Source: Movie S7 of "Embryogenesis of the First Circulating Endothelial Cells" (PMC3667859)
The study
The authors film early quail embryos to ask whether, when and from where endothelial cells might enter the bloodstream, and how labelled cells behave in forming vessels.

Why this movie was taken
It gives a whole-embryo and close-up view of one vascular region in a live transgenic quail embryo, Tg(tie1:H2B-eYFP), cultured ex ovo from stage HH9 to HH13. The YFP marks nuclei of Tie1-expressing cells: endothelial and endocardial cells, though early blood-forming cells can also express Tie1. Left column: wide-field DIC (top) and H2B-YFP fluorescence (bottom), built from stitched tiles and several focal planes. Middle and right: the white-boxed region of YFP at progressively higher magnification; the authors identify it as the presumptive sinus venosus and heart inflow tract. Ventral view, so the embryo's right is on the left. Printed clock 0.00 to 15.84 h; stated interval 12.3 min, although about 90 frames over this time suggests a slightly shorter average. Scale bars 100 µm.

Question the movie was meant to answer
How do the Tie1-YFP cells in this region behave and change position, singly or in groups, over the recording?

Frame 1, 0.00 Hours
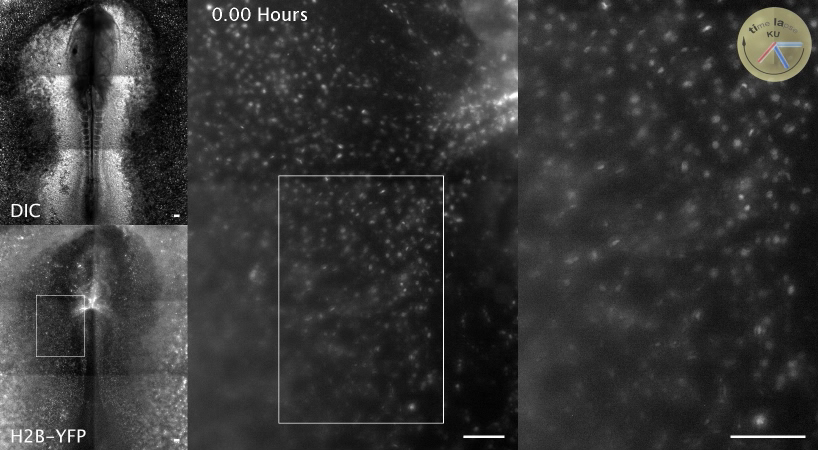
This quail embryo, at about HH9, is building its first vessels by vasculogenesis. In avian embryos generally, angioblasts arise in the splanchnic mesoderm, between endoderm and coelom, and link into a plexus that later forms lumens and remodels. Meanwhile the foregut folds, the anterior intestinal portal moves caudally, and the paired heart fields are drawn to the midline. The inflow tract and sinus venosus form where plexus joins heart, so their cells may move actively, be carried by folding tissue or, once the heart pumps, be swept along by blood. The movie can help separate these because H2B-YFP marks individual Tie1-expressing nuclei, though not cell borders, lumens or lineage (early blood-forming cells can also be Tie1-positive).

At time zero, DIC shows a short row of somites flanking the midline. Tie1 cells are brightest around the portal, probably endocardial and inflow precursors packed closely together. On the embryo's right, just lateral and caudal to this, the presumptive sinus venosus is a loose field of mostly separate nuclei, denser anteriorly and medially, with some short rows that may be early cords. No large vessel is outlined. Blurred nuclei probably lie at other depths, and a still frame cannot reveal motion or flow.

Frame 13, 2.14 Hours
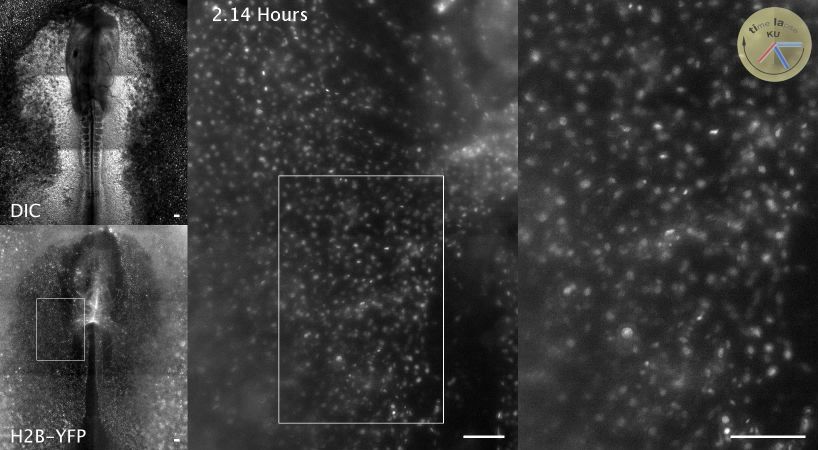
The anterior intestinal portal is moving caudally as the foregut floor closes, bringing the heart-forming tissue toward the midline. The dense Tie1 band descends by roughly 120 µm and the tissue's caudal edge by about 180 µm, well beyond the drift of the neighbouring somites, while a longer bright midline streak now trails anterior to it. These are probably endocardial precursors meeting in the early heart tube. DIC shows more segmented somites, so the embryo is developing normally in culture.

In the presumptive sinus venosus, Tie1 cells remain mostly separate but begin to show local grouping. A hazy patch in the middle of the field sharpens into a short oblique cluster of nuclei, perhaps an early cord coming into focus. More nuclei are distinct across the field; better focus could explain this, as could division or accumulating reporter. Cells nearest the portal move caudally and medially with it, averaging 35–50 µm per hour, while the caudal half of the field shifts mostly by less than 15. This graded, shared motion looks like tissue being drawn into the fold rather than transport by blood, though migration may add to it.

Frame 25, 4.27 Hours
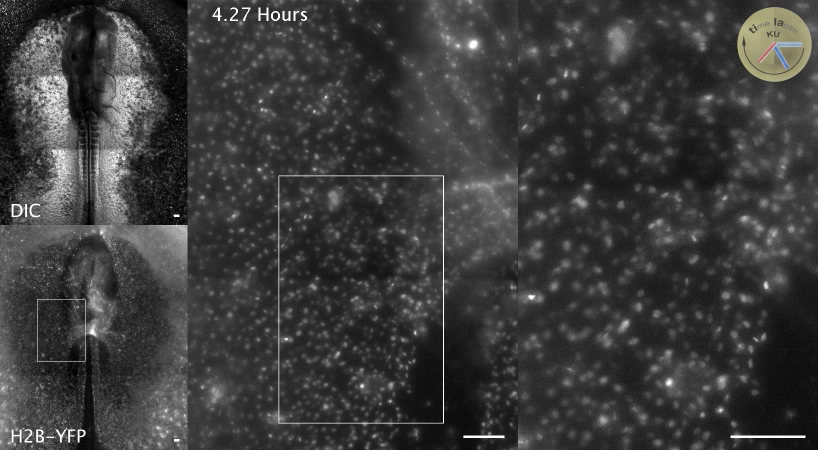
The anterior intestinal portal keeps moving caudally, its caudal margin at about 60 µm per hour, adding tissue to the foregut floor and inflow region. The bright Tie1 band narrows to a thin row of nuclei that lags at about 30 µm per hour, so a hazy Tie1-containing sheet roughly 175 µm long opens between the two, probably the inflow limb on this side. Anterior to it, oblique files of nuclei now converge, probably cords leading toward the heart, although improved focus could also reveal them.

In the presumptive sinus venosus, the oblique cluster lengthens by 3.0 h into a file of nuclei about 180 µm long that reaches the medial margin, then breaks up by about 3.9 h: a transient cord, or tissue passing through focus. Most other cells stay individual. The caudal medial margin becomes a clear boundary by about 2.9 h, with small, bright nuclei facing a nearly Tie1-free zone; the forming dorsal aorta may account for the separate nuclei across the gap. Two hazy, rounded patches also persist. From about 3.2 h caudal cells start moving cranially at 10–25 µm per hour while cells beside the portal still move caudally and medially, so opposing tissue motions begin to converge, with no visible sign of flow.

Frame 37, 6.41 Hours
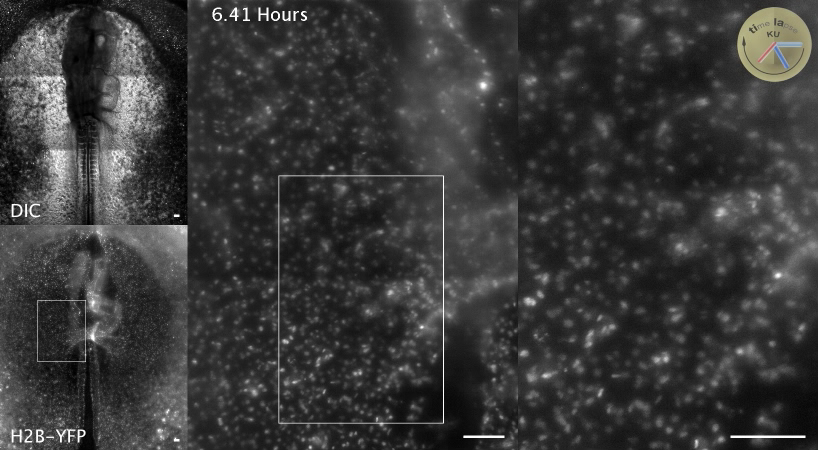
Tie1 cells in the presumptive sinus venosus are now gathering toward the junction with the heart from both sides. Caudal cells move cranially at roughly 10–17 µm per hour, and a bright nucleus on the caudal medial margin also shifts medially, while cells cranial to the junction drift caudally at about 10–15. A second bright nucleus beside the portal's lateral edge stays almost still. The field is therefore shortening onto the inflow region, by migration, by riding on folding tissue, or both; motion shared by so many neighbours suggests tissue carries much of it.

Near that junction, two groups of nuclei take shape around 5 h and persist as loose clusters with little net displacement, perhaps early cords or part of the inflow endothelium. The two hazy patches noted earlier do not last, so they were probably transient groupings or changes in focus. The nearly Tie1-free gap narrows as nuclei across it extend further cranially.

The portal continues caudally at about 40 µm per hour, and the heart outline bulges more clearly to one side. Most cells still move slowly beside their neighbours, with no sign of flow; greater blur limits tracking of individuals.

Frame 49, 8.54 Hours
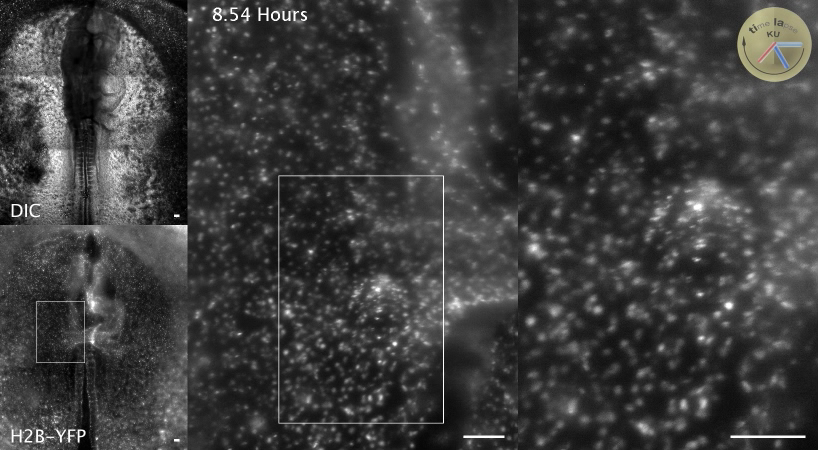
The Tie1 cells next to the heart junction are condensing into one compact, curved structure, probably the early inflow endothelium. The two loose groups give way to a denser patch by about 7.5 h, and by 8.5 h its nuclei form nested arcs around a darker centre, as expected of a curving vessel wall, although no lumen is marked.

Caudal cells keep feeding toward it, moving cranially together at about 20–25 µm per hour, while cells cranial to it drift caudally and laterally. The trunk axis caudal to the portal, with its somites and paraxial Tie1 nuclei, advances cranially at the same speed, so the caudal cells are mostly riding on moving tissue, with any migration of their own added. A bright nucleus in the cluster instead drifts slowly laterally. The portal slows to about 20 µm per hour, and nuclei now occupy much of the former Tie1-poor gap.

Many cluster nuclei appear as short, parallel dashes, unlike the rounder ones farther away. They may be stretched along the wall, but first heartbeats displacing them between focal planes could look the same. Nothing shows cells carried by blood.

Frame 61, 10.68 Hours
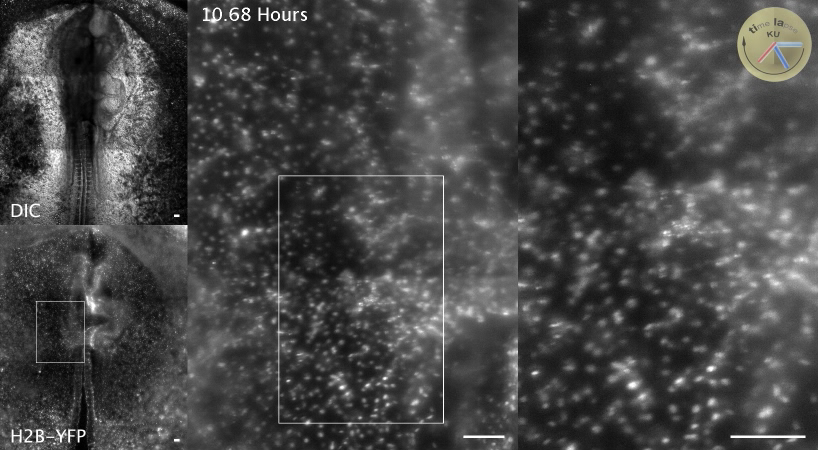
Tie1 cells in the caudal sinus venosus continue to converge on the heart junction, while the junction itself reorganises. Caudal nuclei move cranially at about 15–25 µm per hour, fastest laterally, while the bright nucleus atop the cluster barely moves until about 10.3 h. The trunk axis and its paraxial nuclei advance at 20–35 µm per hour, so caudal tissue as a whole is closing on a more anchored inflow region, and the portal's edge has slowed to roughly 15 µm per hour.

The nested arcs do not persist, so my vessel-wall reading is weaker: the cluster becomes irregular as a lateral group appears near 9.3 h and seems to join it. Tie1 cells now form a broad, hazy band from there to the portal, probably the widening inflow endothelium. Cranial and lateral to it, a Tie1-poor area becomes more distinct and persists.

By 10.7 h cluster nuclei break into fine repeated dashes, and the anchored nucleus is no longer distinct. Pulsing of the inflow between focal planes is a likely cause, but no blood-borne cells are visible.

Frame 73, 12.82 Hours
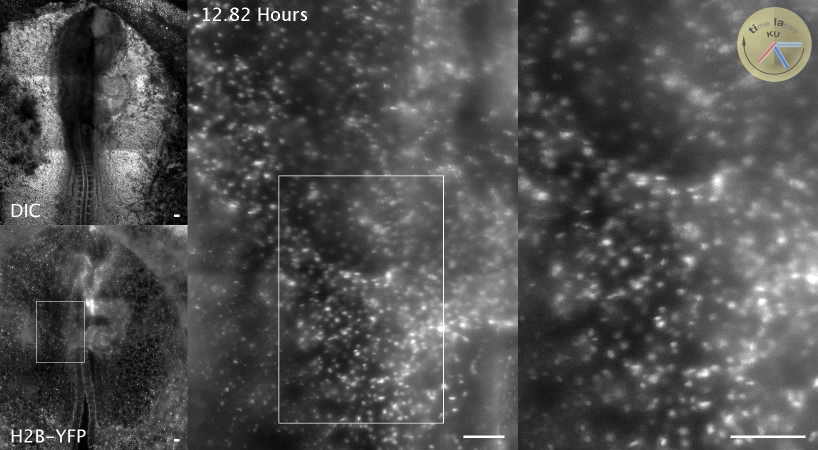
The inflow region and the Tie1 cells around it now begin to shift medially together, at about 10–20 µm per hour, as the caudal trunk also swings that way from about 11.75 h. Cranial convergence continues but unevenly: nuclei in the caudal-lateral field still advance at roughly 15–30 µm per hour, while those nearer the portal slow below 10. Tissue displacement therefore still dominates, but its direction is turning.

The dense dashed cluster breaks up by about 11.4 h, leaving a bright focus, probably one or several closely packed cells, at the band's cranial edge. That edge is unusually straight and coincides with a tile seam, so how much of it is anatomical remains unclear here. Tie1 signal becomes strongest medially, beside the portal, which descends at about 12 µm per hour, and from about 11.75 h nuclei form an irregular row along this hazier tissue, probably endothelium bordering the widening inflow.

On the heart side of the embryo, the flat plexus starts opening into a mesh with small Tie1-free spaces, as a remodelling vascular network would. Repeated dashes appear in changing places among lateral and caudal nuclei, which fits heartbeat tugging. Cells carried by flow could vanish between frames, so circulation is neither shown nor excluded.

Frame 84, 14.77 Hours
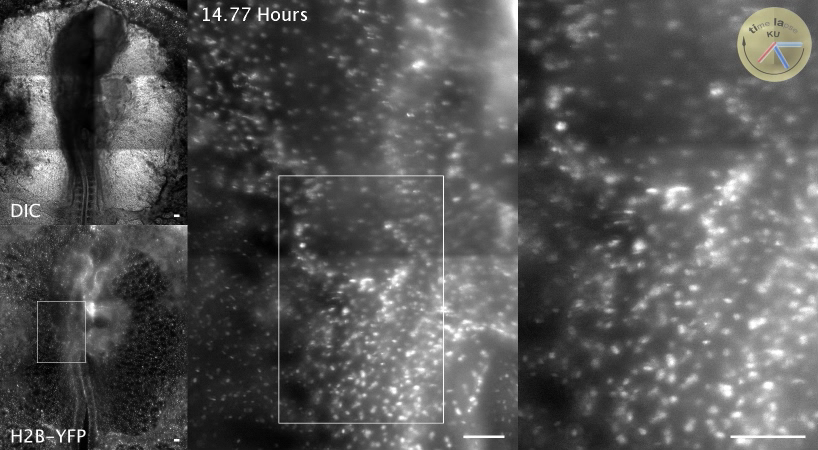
The Tie1 cells around the inflow shift medially as a connected sheet, fastest at 20–30 µm per hour until about 13.9 h, then at about 10 or less. Two bright groups at its cranial edge persist throughout; the lateral one moves roughly 35 µm toward the midline, and a bright nucleus lateral and caudal to it drifts the same way at about 20 µm per hour from 13.5 h. Similar motion in separate cells, and in paraxial nuclei across the former gap, suggests that tissue carries much of it, probably through continued folding and bending of the trunk, though migration may add to it. Cells in the cranial-lateral field instead move laterally, at 20–45 µm per hour after 13.9 h, so the Tie1-poor area between the two widens.

From about 13.9 h, a curved file of nuclei runs from that cranial-lateral field down toward the bright groups. It crosses the tile seam, so it is more likely a real border, perhaps endothelium along the venous inflow. The portal's edge still descends, at only about 10 µm per hour.

On the heart side, the plexus is now a clear polygonal mesh around many Tie1-free islands. Many inflow nuclei become short oblique dashes, fitting stretch or heartbeat tugging. No cell is seen leaving the wall or travelling in blood, but this frame interval would miss fast transit.

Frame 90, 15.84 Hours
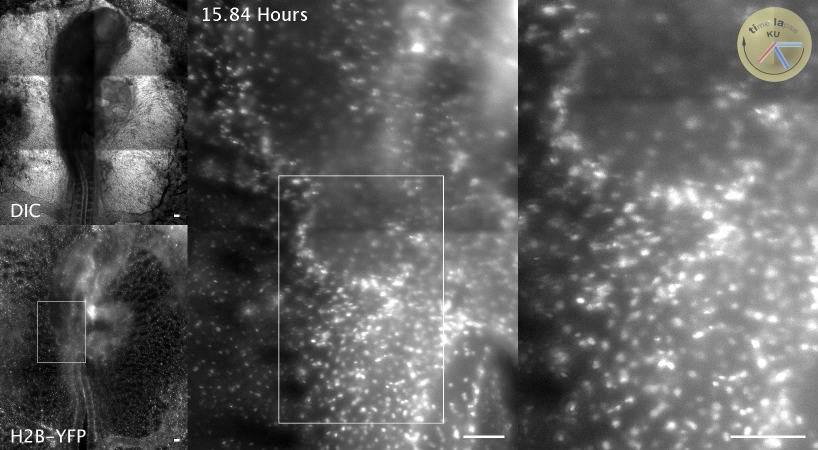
The Tie1 cells at the inflow are mostly holding position now, moving at about 15 µm per hour or less and mainly cranially, while their local grouping changes. The medial bright group barely shifts, and the lateral one moves only about 15 µm toward the midline as it loosens into separate spots after 15.5 h, so the earlier medial drift has slowed. From about 15.1 h an oblique file of nuclei runs caudally and laterally from the medial group, bordering a Tie1-poor pocket. It may be endothelium lining a forming channel, but it is already fraying by the end.

The curved lateral file persists and outlines the larger Tie1-poor area beside the heart, while cells lateral and cranial to it still move away from the midline. The sharp cranial edge stays with the cells as the tile seam moves about 65 µm cranially, so this is a real tissue border.

A rounded cluster appears caudal-laterally at 15.1 h, drifts laterally and loosens; regrouping or focus could explain it. The field brightens strongly without more nuclei being resolved caudally, so reporter accumulation or thicker tissue is more likely than new cells. No entry into blood is visible, though sampling is too slow to exclude it.

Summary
This quail embryo builds its inflow vessels by gathering Tie1 cells beside the heart while folding tissue carries them. At 0 h the presumptive sinus venosus is a loose field of mostly separate nuclei. The anterior intestinal portal moves caudally at about 85 µm per hour at first, 60 by 2–4 h, 40 by 4–6 h and roughly 10–15 after 8.5 h; nearby cells follow it while the caudal field gains a clear edge against a Tie1-poor gap. A file of nuclei about 180 µm long forms at 3.0 h and is gone by 3.9 h. From about 3.2 to 10.7 h caudal cells move cranially together at roughly 10–25 µm per hour, until about 8.5 h against cells coming caudally from the other side, and the gap fills. Nuclei form nested arcs near 8.5 h, which later disperse. From 10.7 h the tissue turns medially, peaks at 20–30 µm per hour before 13.9 h and then slows, while cranial-lateral cells move away and a Tie1-poor area widens. Meanwhile the plexus on the heart side opens into a mesh. Resolved nuclei increase mainly before 3 h; later brightening may reflect reporter or thicker tissue.

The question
The movie answers this mostly. Tie1 cells begin mostly as individuals (0 and 4.27 h), then move largely with their neighbours, cranially toward the inflow and later medially. Local groups form, loosen and regroup: the 3.0 h file, loose clusters near 5 h, a compact cluster at 8.54 h, bright edge groups at 12.82 h and a bordered field at 15.84 h. The junction holds nearly still while caudal cells approach, so the field does not move as one rigid piece. From 6.4 to 10.7 h the trunk axis and paraxial nuclei advance at similar or higher speed, so tissue motion explains much of the displacement; individual migration on top of it is not separated. In other quail recordings of this line, medial movement was mostly tissue drift and cell-autonomous motion appeared only after subtracting it (PMC2939056). No cell visibly leaves the wall or enters blood, but frames about 11 min apart, and the blur, cannot exclude it.

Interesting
1. The heart bulges toward the embryo's left if the stated ventral orientation holds (DIC, clear by 4.27 h), whereas chick hearts loop rightward (PMC4129494) and another embryo from this study (Movie S4) bulges to the opposite side. This could be reversed looping in culture or a mirrored image, which would also swap the side named here. The side seen is clear, the cause is not. Check image handedness, then Pitx2 expression and looping in sibling embryos.

2. Nuclei form nested arcs around a darker centre at 8.54 h, then become repeated dashes. This could mark a transient curved wall, or early pulsation displacing nuclei between focal planes. I lean toward motion contributing, with low confidence. Fast single-plane imaging, with and without reversible heartbeat arrest, would distinguish them.

3. Tie1 cells keep a sharp edge against a Tie1-poor area that widens through 15.84 h as tissue on its two sides moves apart. It may be the margin of an inflow channel or an avascular tissue. I am fairly sure of the border, but not its identity. Dye injection into the circulation, with endothelial membrane labelling and optical sections, would test for a lumen.

